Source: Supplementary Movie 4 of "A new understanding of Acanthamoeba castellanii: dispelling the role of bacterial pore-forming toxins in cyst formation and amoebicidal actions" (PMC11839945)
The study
The authors expose the free-living amoeba A. castellanii, which alternates between active trophozoites and dormant cysts, to many bacterial species, some of which make pore-forming toxins. They measure cyst formation, cell death, shape and motility, and compare with mammalian macrophages.

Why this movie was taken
It is one of four matching movies, each with a different bacterium, used to track single amoebae. Here the amoebae were infected with Bacillus thuringiensis, a toxin producer, at 200 bacteria per amoeba in a nine-salt solution (about 45 to 48 h before filming; the paper gives both times). Label-free holographic microscopy (HoloMonitor M4), single panel shown as a tilted 3D surface. There are no stains; colour is optical thickness, from red (thinnest, -2.4 µm) through black and grey to white (thickest, 15.9 µm). One image every 2 min for 3 h, at room temperature; printed clock 0:00 to 3:00 hrs. Scale bar 200 µm, with ticks every 50 µm.

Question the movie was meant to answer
How do the amoebae move, and what are their shape and thickness, over 3 h in the presence of this bacterium?

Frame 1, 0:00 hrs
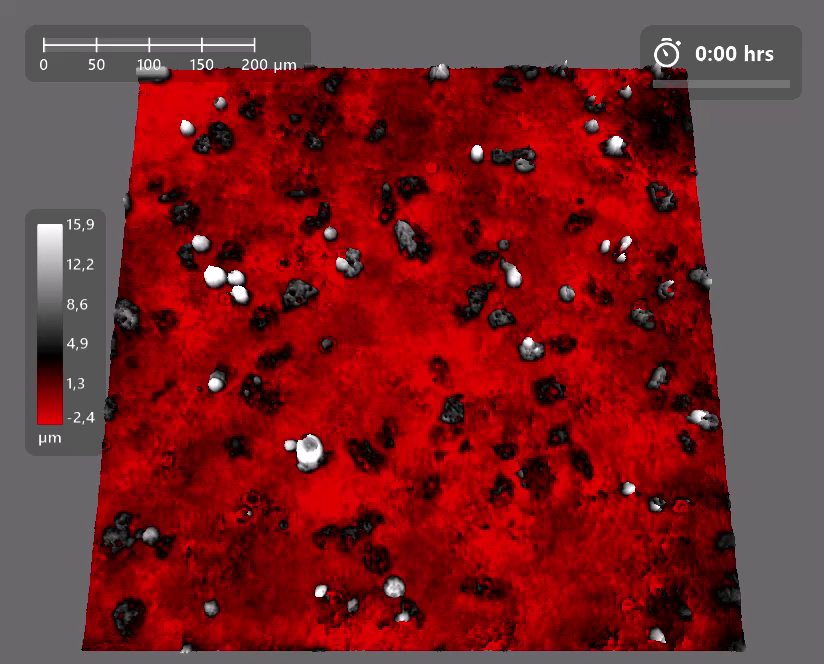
Acanthamoeba trophozoites are flattened hunters: actin polymerisation pushes out broad pseudopods and spiny acanthopodia, myosin pulls the rear along, and bacteria are engulfed into food vacuoles while a contractile vacuole expels water. Under starvation or stress, they can round up, lose water and build a cellulose-containing cyst wall. *B. thuringiensis* is potentially both prey and threat, because its pore-forming toxins can breach membranes, let ions and water leak, and disrupt the cortex that drives crawling. The movie asks how amoebae move and hold their shape about two days into this encounter, in a salt solution offering little food besides bacteria.

The population is already mixed. Many amoebae are spread, low and irregular, roughly 20–35 µm across, with thin patches inside that are probably vacuoles, as expected of adherent trophozoites. Others are compact, smooth and optically thick, mostly about 10–18 µm wide, some singly and some touching flatter neighbours; a tight group includes one about 22 µm wide, and the largest thick mass, about 30 µm across, may be more than one cell. These could be cysts, encysting cells, or rounded stressed or dying amoebae; dense contents also raise optical thickness, so height alone cannot decide. Individual bacteria are not clearly resolved. One frame cannot show which cells crawl, so persistence of shape and position over the coming hours will be the test.

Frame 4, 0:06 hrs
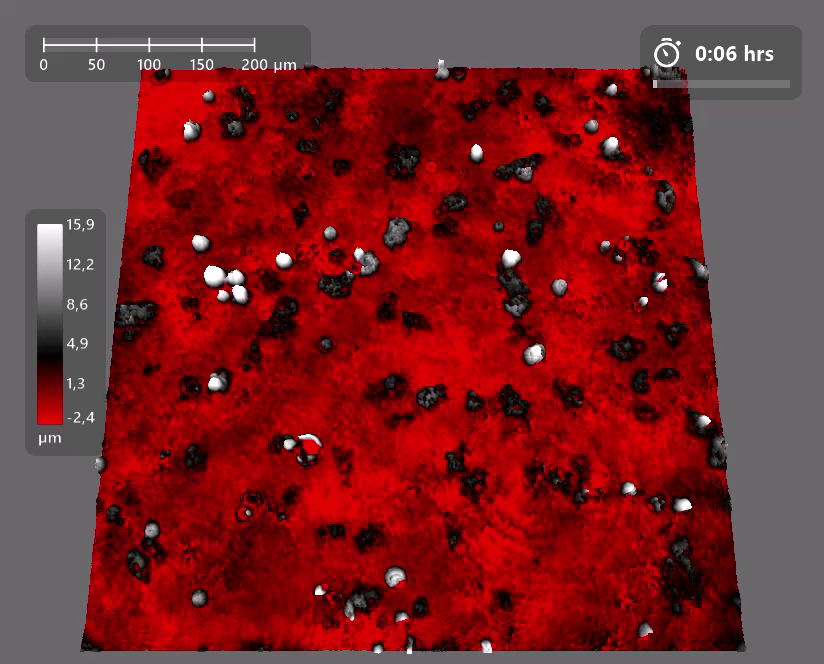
Most of the flat amoebae are crawling, so two days with *B. thuringiensis* has not stopped actin-driven motility in this group. Nearly all have changed outline and position within six minutes. One that can be followed near the centre of the field travelled roughly 25 µm, about one body length, or around 4 µm/min. Cells that keep extending and retracting like this probably still have ATP, a working cortex and reasonably intact membranes.

The compact amoebae behave differently. The tight group holds its place, as expected of cysts or immobile rounded cells, and from 0:04 it reads as four bodies rather than three. The fourth, and another single that seems to appear in a bare area, both sit exactly where a thin ring already stood at 0:00. They were therefore probably there all along, with their height lost to a phase-reconstruction error; new arrivals or rapid encystment are not needed to explain them. Two flat amoebae now line up against a compact one, which may be chance contact.

The largest, thickest cell alternates between dome and hollow ring without moving, most likely the same error at high thickness rather than lysis.

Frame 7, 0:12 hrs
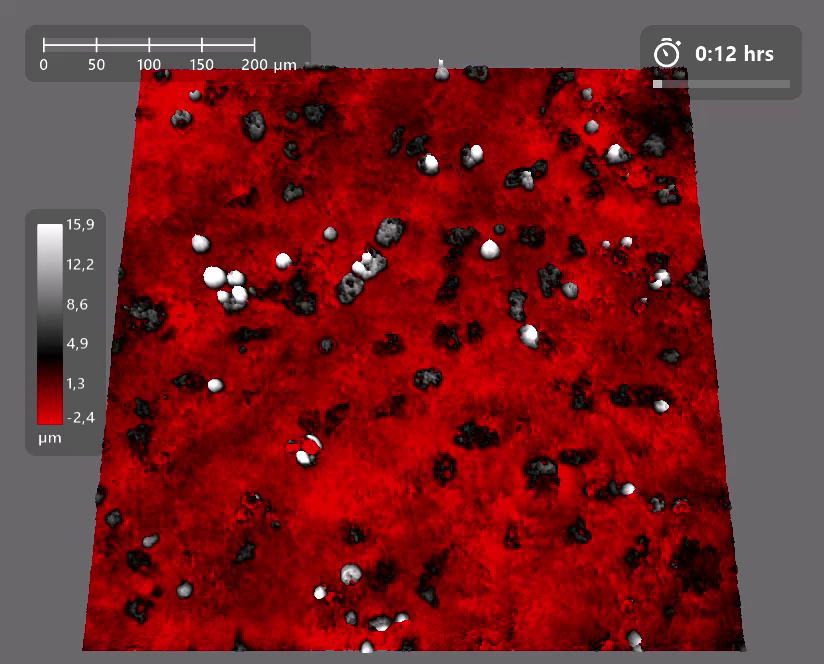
The spread trophozoites are still crawling and reshaping, while the compact amoebae now split into fixed and mobile ones. The tight group of four and several singles hold their places, as firmly attached cysts or rounded cells might. Other rounded bodies travel roughly 20–40 µm while keeping a compact profile. Several shift the same way with neighbours left behind, which fits gentle flow moving weakly attached cells, although slow crawling by rounded trophozoites is also possible.

Contact can probably move them too. Two stacked flat amoebae separate; one advances against a grey rounded cell, which then shifts about 10 µm ahead of it, consistent with pushing by a working actin cortex. A flat amoeba also reaches the fixed group without dislodging it. No engulfment is evident.

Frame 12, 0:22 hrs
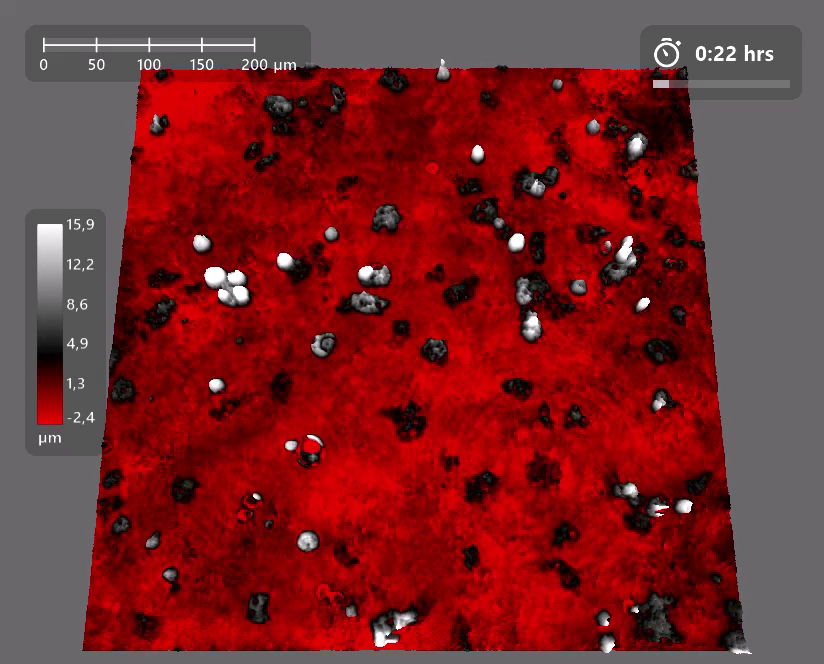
Crawling trophozoites keep running into their compact neighbours, and contact explains part of the traffic among rounded cells. A thick, smooth body that had slid about 20 µm one way by 0:12 is turned back: it shifts roughly 25–30 µm the opposite way between 0:14 and 0:22 while flat amoebae pass under or against it, probably pushing it with pseudopods. Elsewhere a domed cell covers about 40 µm in six minutes, keeping the heading it had before and an unchanged round outline, then almost stops. A uniform, steady flow cannot produce both; local drift of loosely attached cells, a push, or intermittent crawling of a rounded trophozoite all remain possible.

One flat amoeba slides onto two anchored compact bodies. Another small rounded cell now sits inside a broader, ring-like outline, which could be an amoeba climbing over it, attempted engulfment, or the cell itself re-spreading. The fixed foursome stays put, as cysts or inert cells would.

One thick body is replaced by a sharp thin disc at the same site, more likely a phase error than lysis. No spread amoeba can be followed into a cyst.

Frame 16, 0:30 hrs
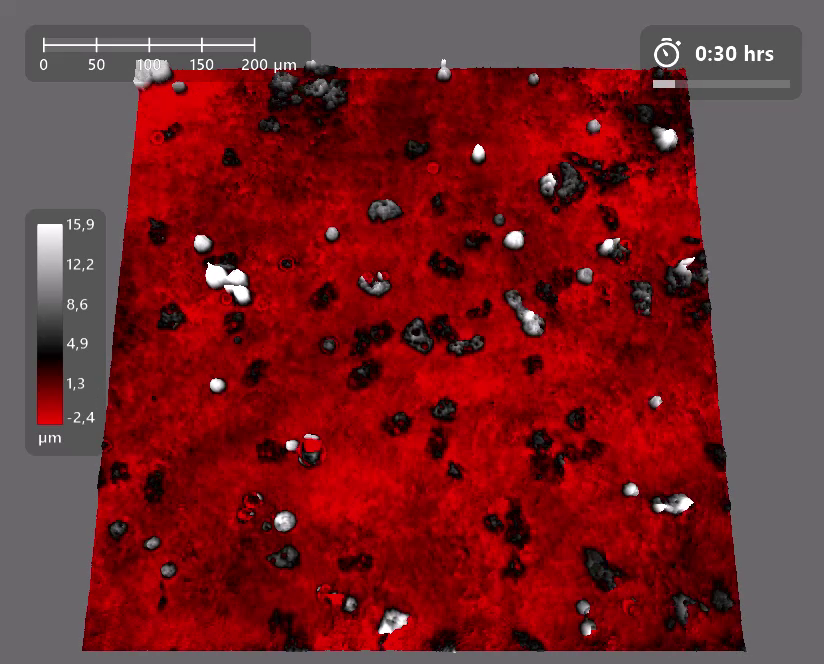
The trophozoites keep crawling and exchanging partners. Their contacts with rounded cells mostly break up again, as in exploratory collisions rather than successful feeding. One flat amoeba touches a small compact body, then crawls off and leaves it almost in place. The small rounded cell seen inside a ring-like outline now sits near the same spot without its broad rim, which favours an amoeba having passed over it rather than lasting engulfment or re-spreading.

Thickness alone does not tell whether a cell is anchored. A domed, speckled cell glides about 27 µm in small, even steps, along the heading of its earlier burst and without any change of its round outline, while nearby compact cells barely move. Slow crawling of a rounded trophozoite would fit, but so would slow drift of a loosely attached cell; anchored neighbours cannot rule drift out. Two thick, textured amoebae also reshape and end joined by a narrow waist, probably adhering; fusion cannot be judged.

One member of the fixed foursome and another single body give way to thin rings on site, again probably phase errors. I see no clear lysis or encystment.

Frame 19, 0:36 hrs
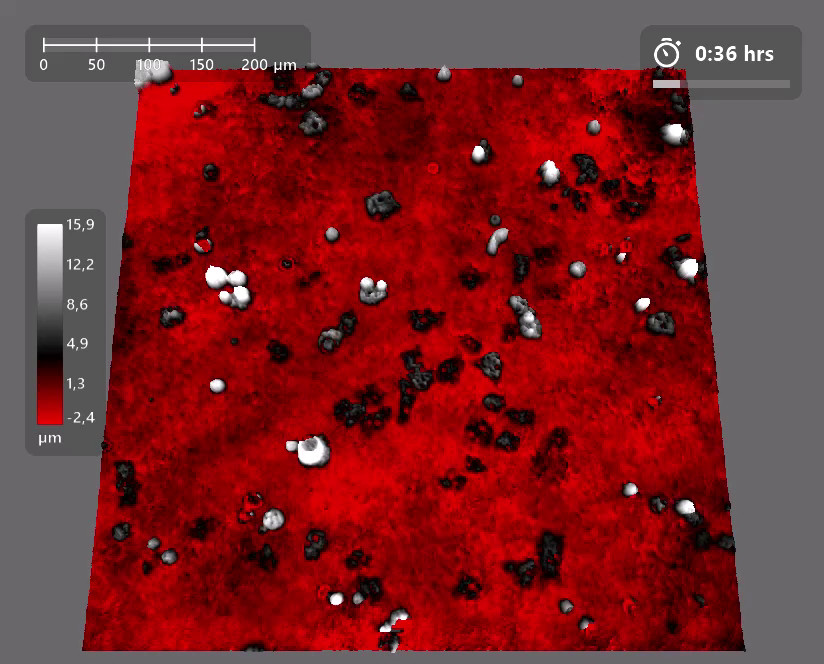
A tall rounded body turns out to be elongated. Over six minutes, a domed cell near the centre drops in optical thickness, becomes a bent rod about 30 µm long and 13 µm wide, and shifts roughly 15 µm toward a small compact neighbour. Its footprint and its optical thickness summed over the body change by only about a tenth. That fits a long cell, or two joined compact cells, tipping from its end onto its side as it slides. A trophozoite relaxing a contracted cortex would look similar, so the change does not yet separate a living, flexible cell from a walled or inert one. Another domed, textured cell creeps about 10 µm in even steps.

Flat trophozoites still crawl and briefly gather in loose chains. One reaches a small, stationary compact body and spreads around it, leaving the body's outline visible; climbing over or early engulfment both fit. Elsewhere, another pulls away from a compact partner. The two thick amoebae joined by a waist remain together, favouring sustained adhesion, but not proving fusion.

The fixed foursome shows all four thick bodies again, supporting phase error rather than loss. I still see no clear lysis or encystment.

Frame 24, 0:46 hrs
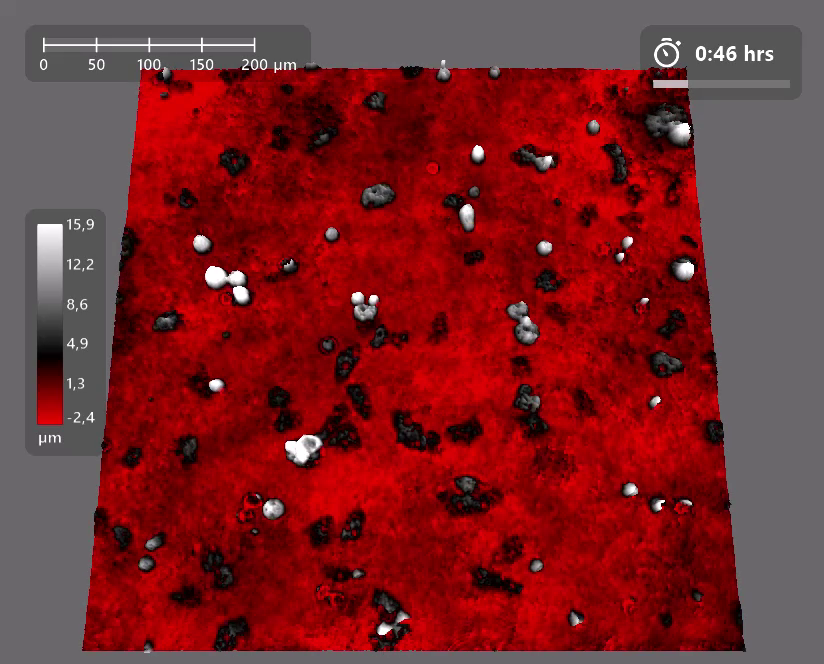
The spread trophozoites remain motile, breaking up their loose central chain, and one close contact resolves: the amoeba that had spread around a small rounded body moves away, leaving the body in place. That favours climbing over it, or abandoned engulfment, rather than feeding.

The rod-shaped body becomes a shorter, thicker, upright ovoid while travelling roughly 35 µm. Tipping back toward its end explains this as well as cortical contraction does; either way the rise in optical thickness reflects orientation or shape, not encystment. Two other rounded cells shift about 35–45 µm. One touches the tip of a stretched flat amoeba, then moves alongside as that amoeba shortens, so towing is possible. All three travel in broadly the same direction, however, so weak drift carrying loosely attached cells now looks likely, with anchored singles resisting it.

One thick amoeba moves about 15–20 µm with its compact knobs, which may be adhering cells. The waist-joined pair persists without visible merging. I see no clear lysis or encystment.

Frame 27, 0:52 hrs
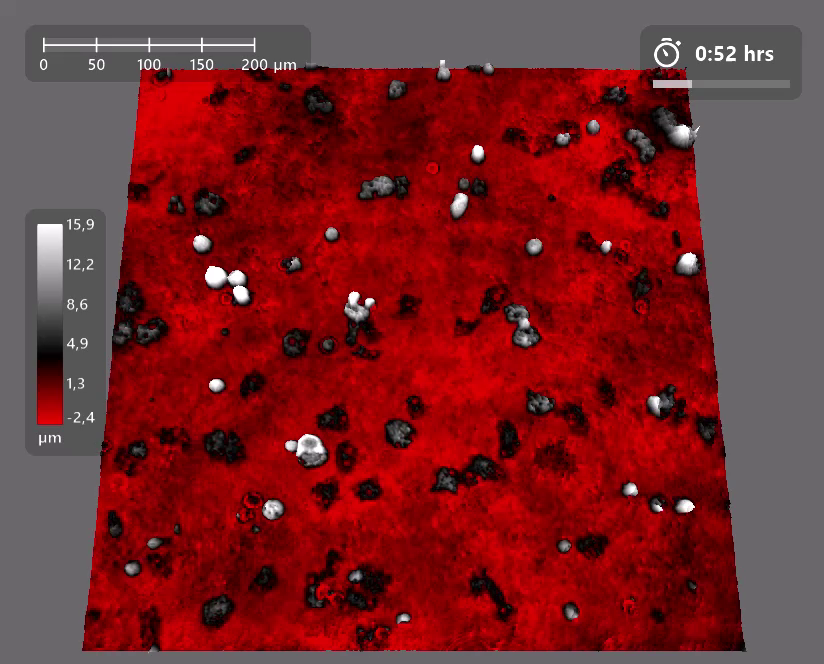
Trophozoites keep feeling over rounded neighbours without keeping them. A flat amoeba crawls onto the small body with the thin halo, drapes around it, and emerges on the far side within six minutes, leaving it in place. Its actin-driven cortex is evidently intact, but the passage looks like crawling over or probing, not engulfment; the body's firm attachment would fit a cyst, without proving it.

Elsewhere, contact does carry a partner along. A flat amoeba reaches a single rounded cell and passes to its other side; the rounded cell then shifts roughly 30 µm behind it, probably towed by adhesion. Two other rounded cells, with no companion attached, move only about 10–15 µm along the heading that loose bodies took earlier. Weak drift may therefore continue, but it cannot explain the towed cell, which goes a different way.

The upright ovoid tilts and shifts as another amoeba passes, while the waist-joined pair persists unmerged. I see no clear lysis or new cyst.

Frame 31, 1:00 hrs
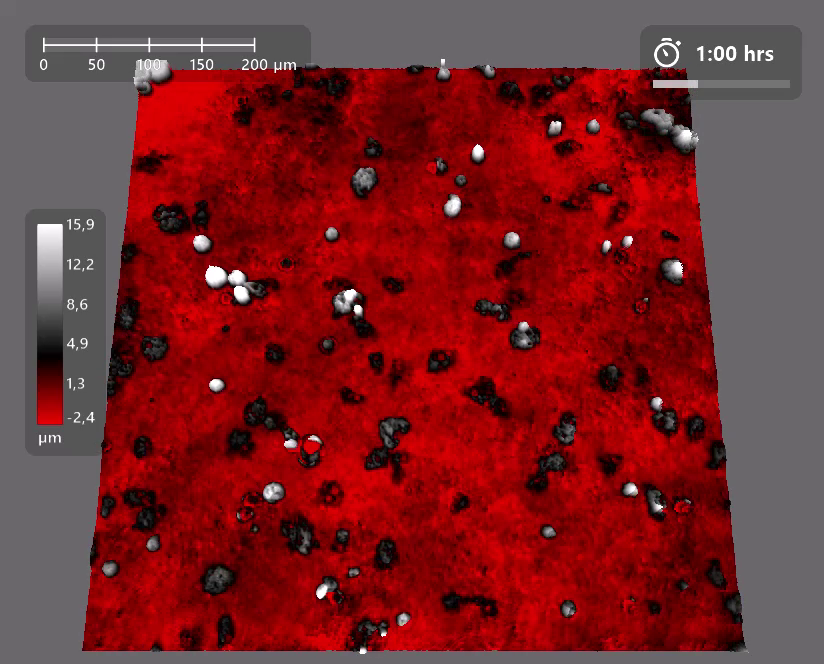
The trophozoites now show that even long-lasting adhesions are reversible. The waist-joined pair near the centre separates between about 0:54 and 1:00; one partner crawls off as a flat cell and the other stays with a small compact body on its edge. This argues against fusion and suggests the small body helped bridge them. The amoeba with compact knobs still holds them, though they change position on its surface.

Another trophozoite keeps its place while its rounded outline folds into a C. Actin-rich pseudopods probably extend either side of a retracting or slower edge. An early food cup is possible, but no target is visible inside.

A rounded cell shifts about 20 µm once a flat amoeba touches it, fitting a push. Two others shift similar distances the same way, without a companion staying attached, so crawling or weak local flow remains open; anchored singles and the foursome stay put. I see no clear lysis or encystment.

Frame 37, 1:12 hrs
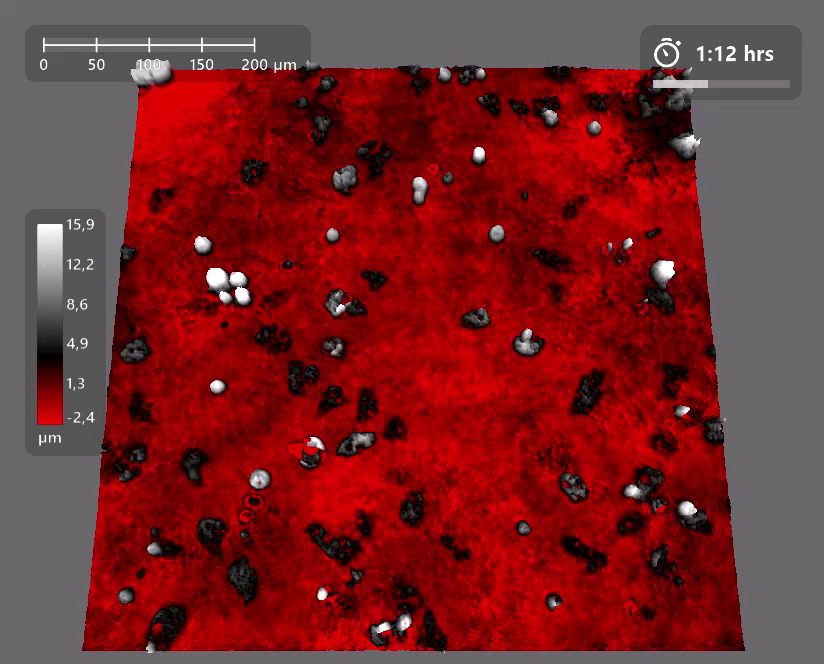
Trophozoites remain motile, and one contact lasts longer than the brief passes I described. An amoeba drapes over a small compact body near the centre by about 1:04, forms a ring-like rim around it, and is still there at 1:12. That fits prolonged probing or attempted engulfment, but the body is not clearly enclosed. The C-shaped amoeba closes into an ovoid within two minutes, then stretches as it crawls, so its fold was probably ordinary reshaping.

Elsewhere, a flat amoeba passes beneath a rounded cell, which looks taller while they overlap and ends roughly 30 µm away. The extra optical thickness comes from stacking; the amoeba probably carried or pushed it.

Four well-separated rounded bodies, mostly without companions, glide about 15–35 µm in nearly the same direction, which is also the heading of earlier loose cells. Flat amoebae crawl every way at the same time. That contrast favours weak drift of loosely attached cells over crawling. The rod-like body again goes from upright to lying flat, with a slight waist, as it travels, which fits a long or paired body rolling and needs no change of shape. Anchored singles and the foursome stay put. I see no clear lysis or encystment.

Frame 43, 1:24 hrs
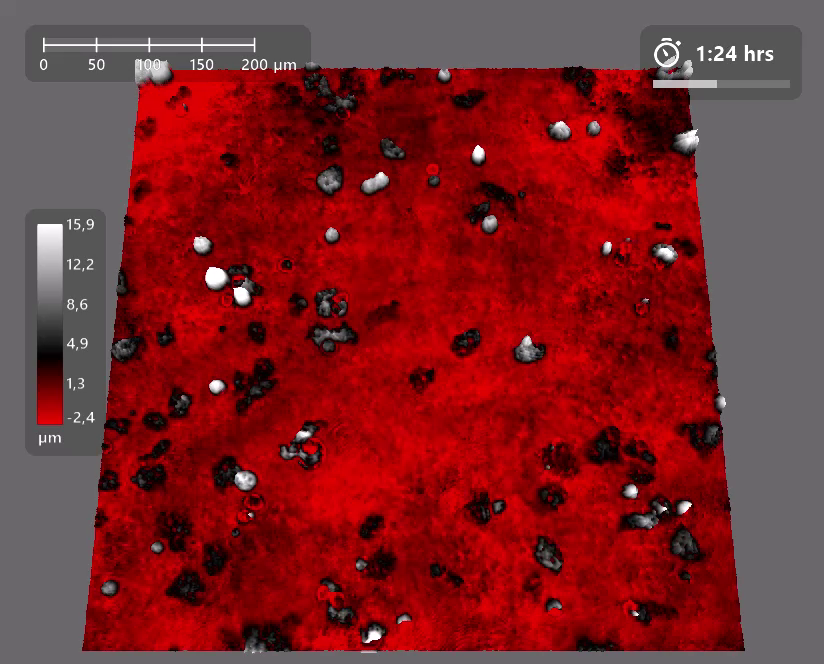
The trophozoites still crawl and probe, and the long contact near the centre now looks non-ingestive. The small compact body re-emerges almost uncovered by about 1:16, then an amoeba spreads over it again; at 1:24 the body sits exposed at that amoeba's edge, in its original place. Repeated probing fits better than engulfment, although I cannot tell whether the same amoeba returned.

A different encounter begins in the front half of the field. A small compact body, about 12 µm wide and gliding alone, is approached by a flat amoeba at 1:22, and the two touch at 1:24. Another flat amoeba reaches the largest thick cell by about 1:16 and stays pressed around it, so its adhesion and flexible cortex still work. A trophozoite also enters the foursome, where two members now read as thin rings, most likely phase errors rather than predation.

The rod-like body glides roughly 45 µm while tilting flat and showing two lobes, as a rolling bent cell or adhering pair would; division is also possible. Other rounded bodies shift about 10–30 µm, broadly the same way, some before any contact, so weak flow fits better than pushing. I see no clear lysis or encystment.

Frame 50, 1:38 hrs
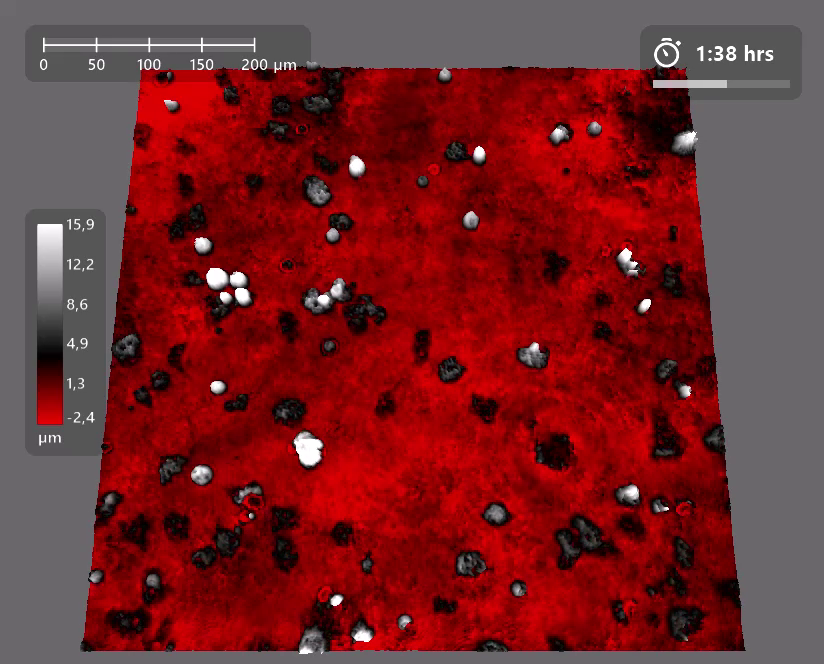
One trophozoite seems to take in a compact body and then stops crawling. The flat amoeba that reached the small drifting body overlaps it at 1:26 and contracts around it; from about 1:32 only a single rounded cell, roughly 20 µm wide, occupies the spot. No second body shows and no amoeba leaves. Its optical thickness, summed over the cell, is about the total of both partners before contact, so both are probably still there. Engulfment would do this; tight wrapping or stacking would look the same from above.

Other grips are released: the small haloed body near the centre is exposed at its original site from about 1:28, and the largest thick cell is free of its amoeba by then.

The rod-like body is again a single upright ovoid, about 25 µm on, with no separated daughter, so bending or tilting fits better than division. A speckled rounded cell moves roughly 40 µm along the common heading, partly without a flat cell touching it.

The foursome is complete again, supporting phase error. One broad, very thin amoeba, faint near this site since the first frame, has thickened without leaving; extreme spreading or leakage through damaged membrane could explain it, but lysis is not shown. I see no clear encystment.

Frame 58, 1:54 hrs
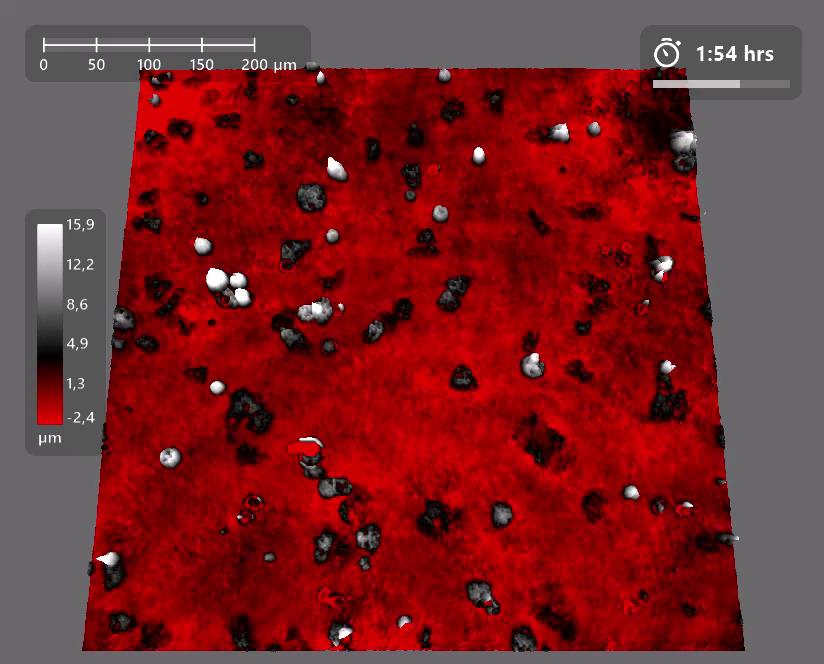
The rounded amoeba that closed over a small body stays where it is, which supports retention of that body. Its position changes by no more than about 5 µm and its summed optical thickness is steady, although a flat trophozoite presses against and partly under it at 1:46–1:50 before leaving.

Other rounded bodies keep gliding, on similar headings. The speckled cell travels roughly 35 µm, unevenly, and its circular outline never changes; when a flat trophozoite overlaps it around 1:46–1:48 its optical thickness rises by stacking, but it is not carried off. Another domed cell glides about 30 µm in small steps. An irregular thick cell elsewhere moves about 35 µm the opposite way, but with a flat amoeba attached or overlapping, so it was probably carried. Weak drift of loose cells plus haulage by amoebae accounts for all three.

The ovoid body lies down as a slanted, waisted rod by about 1:46–1:48, then stands tall again, probably by rolling.

The very thin amoeba shifts roughly 15 µm and changes outline. That weakens my leakage idea and favours a slow, extremely spread trophozoite, although passive drift is possible.

An amoeba keeps a compact body attached on its upper surface, while a foursome member again reads as a ring. I see no clear lysis or encystment.

